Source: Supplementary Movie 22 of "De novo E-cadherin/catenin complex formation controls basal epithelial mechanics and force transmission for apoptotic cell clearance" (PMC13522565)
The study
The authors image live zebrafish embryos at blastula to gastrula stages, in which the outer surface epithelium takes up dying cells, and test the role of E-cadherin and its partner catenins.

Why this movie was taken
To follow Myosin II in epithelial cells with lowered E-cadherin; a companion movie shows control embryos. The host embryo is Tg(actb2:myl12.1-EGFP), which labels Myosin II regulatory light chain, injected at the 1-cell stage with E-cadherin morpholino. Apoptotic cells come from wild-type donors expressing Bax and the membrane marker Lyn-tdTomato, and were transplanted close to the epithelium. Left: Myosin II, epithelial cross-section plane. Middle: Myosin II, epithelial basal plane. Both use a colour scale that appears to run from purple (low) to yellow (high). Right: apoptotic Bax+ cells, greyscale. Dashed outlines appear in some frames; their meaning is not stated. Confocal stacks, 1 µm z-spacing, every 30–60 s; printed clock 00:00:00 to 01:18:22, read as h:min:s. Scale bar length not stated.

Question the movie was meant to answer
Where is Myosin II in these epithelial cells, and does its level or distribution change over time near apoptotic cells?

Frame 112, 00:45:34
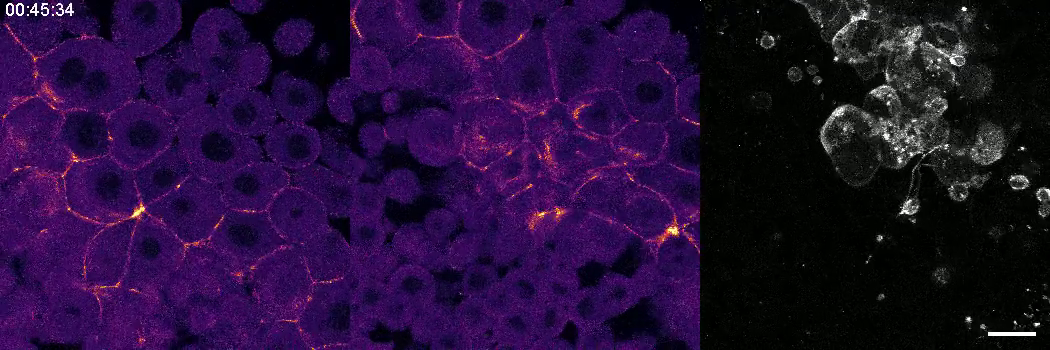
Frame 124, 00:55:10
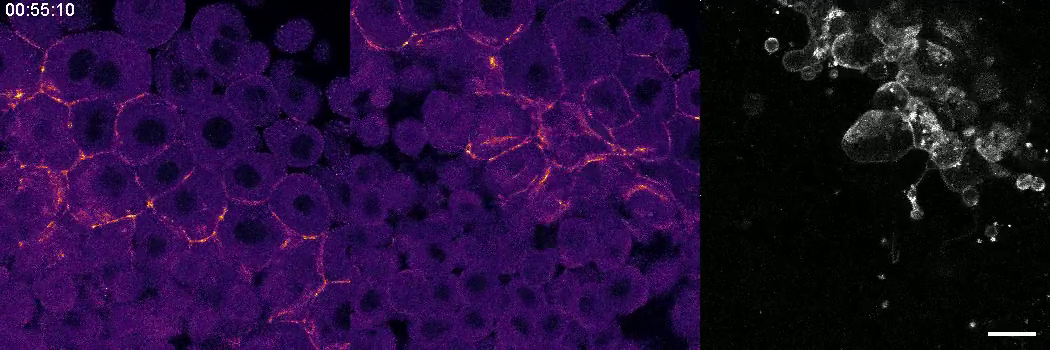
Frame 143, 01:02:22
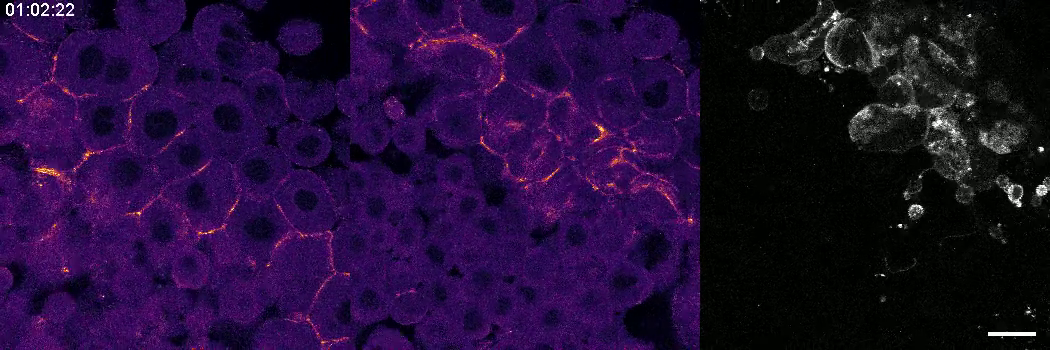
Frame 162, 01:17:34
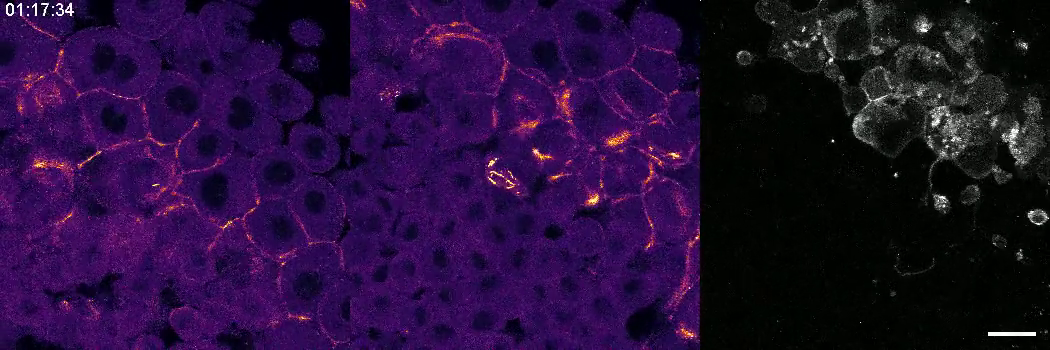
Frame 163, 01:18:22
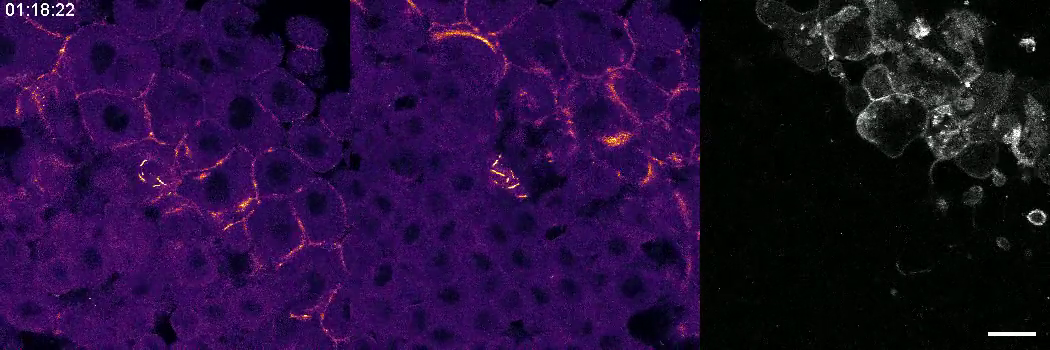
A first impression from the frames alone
Short, straight, intensely bright rods in the Myosin channel build up inside one body that has no clear Bax+ partner. Seen: rods appear at 01:03:10 where none were visible before, multiply into a cluster by 01:07:58 and persist to the end. They are discrete, straight, variously oriented and sharper than any other Myosin structure in the movie. In cross-section they form a broken ring, so they probably lie around the periphery of one body. Inference: regulatory light chain bundled into ordered stacks or actomyosin rods in a stressed, energy-depleted or dying host cell. Rod-like actin bundles are known in stressed cells, but Myosin rods of this form are not a usual feature of this epithelium. Alternatives are autofluorescent crystals or debris, or bacteria. The background does not explain them.

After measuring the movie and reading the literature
Bright short rods appear in one embryo body
At one site in one of five zebrafish Myosin movies, sharp bright rods about three thousandths of a millimetre long appeared within minutes in the Myosin colour channel, around a cell-sized body that was not a labelled dying donor cell; what they are made of, and why they appear, was not tested.

At one site in one of five Myosin movies, a patch of very bright short rods appears late in an E-cadherin-depleted zebrafish embryo, just below a labelled apoptotic cell. The tests that would identify the rods cannot be run on these files: there is no empty spectral channel, non-transgenic host, full z-stack, or actin, cofilin, DNA or death marker.

The sighting itself holds. No rods are at the site in frames 142-143; two are there at 144, and five to nine per plane from 151. Saturated pixels rise from 3 or fewer to a peak of 87, then 56 in the last frame, while the background is steady and no frame after 142 is a repeat. Rods are about 3.3 um long and 0.7 um wide, persist as a pattern and sometimes curve. In the shallower plane they form a broken ring in frames 160 and 163, but are missing in several frames between.

Several measurements cut against the first reading. Bright junctions are just as thin. Single rod-like detections are as frequent in the control movie (336 v 322); only clustering marks this site, and it does so in 10 of 20 frames. Onset need not be assembly: the first rods sit at the edge of a dark gap and the outline grows with them, so a body may have moved into the plane. The body, about 20 by 9 um, has raised signal between rods, but its outline threshold is not specific and rod blur may contribute; no nucleus was found, by a weak test. A faint red excess lies at the rods in 16 of 17 frames, and not at junctions; bleed-through from saturated rods or broad autofluorescence could each give this.

The leading account, about 45%, is host actomyosin gathered into bundles at the edge of an unlabelled cell or fragment. Autofluorescent or foreign rods are about 28%, ordinary contractile Myosin about 17%.

No cluster occurs in control, p120-catenin or alpha-catenin movies apart from title text, and none was seen in Movie 20. There is no second E-cadherin morphant Myosin movie, so no link to E-cadherin loss or to apoptotic neighbours is claimed.

The source paper does not mention the rods in the parts read; the figure of what appears to be this embryo stops at 60.46 min. The nearest opened paper describes actin-cofilin stress rods. What is left as new is a single sighting of unknown composition.

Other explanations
(1) Autofluorescent crystals, debris or foreign rods (including bacteria) in or on a body, about 28%. For: fairly uniform length, display saturation, red excess in 16 of 17 frames. Against: number and length grow in minutes, some look curved, no independent swimming or division evident. (2) Ordinary contractile Myosin on an epithelial protrusion or phagocytic cup, about 17%. For: ring shape, epithelial edge, the paper reports excess basal Myosin in these embryos, control Myosin rings small bodies. Against: separate rods, thinner than other basal Myosin, no labelled corpse there. (3) Rods already present in a body that moves into the plane, about 45% as an account of onset only, compatible with any identity. For: first rods lie at the edge of a dark gap and the outline grows with them; cluster shifts more than tissue. Against: rod pixels rise from 45 (148) to 97 (162) after the outline settles, though rotation or focus could do this too. (4) Display, compression or repeated-frame artefact, under 3%. Remaining about 7%: none of these.

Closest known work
Nearest opened: PMC8635511 (passages): energy depletion makes reversible cytoplasmic actin-cofilin rods in Dictyostelium. Same: rods in cytoplasm. Differs: actin-cofilin; no returned passage reports Myosin in rods. PMC8119500 (one passage opened): proteins enriched in actin rods of a neuronal model; that passage does not list Myosin. PMC13522565 (source, opened): contact-site Myosin only. Abstracts only: PMC5071871 (myosin II and cofilin binding to actin mutually exclusive), PMC3877059 (cofilin overexpression and photostress of imaging promote rods), PMC11335285 and PMC7365473 (Myosin II bundles and stacking). Left as new: only the sighting of clustered rods in a Myosin light-chain channel at one site in one early zebrafish embryo; their composition is not established.

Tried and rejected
Display rescaling or repeated frames as cause: rejected. Labelled donor corpse at the site: no red outline. 'Sharpest Myosin structure': rejected, junctions are as thin. Counting single rods as the test: rejected, the control gives as many (336 v 322); clustering was used instead. Bright ring in control Movie 21: phagosome-like ring, not separate rods. Bright speck in Movie 27: junctional Myosin. First detector run gave no output and was replaced.

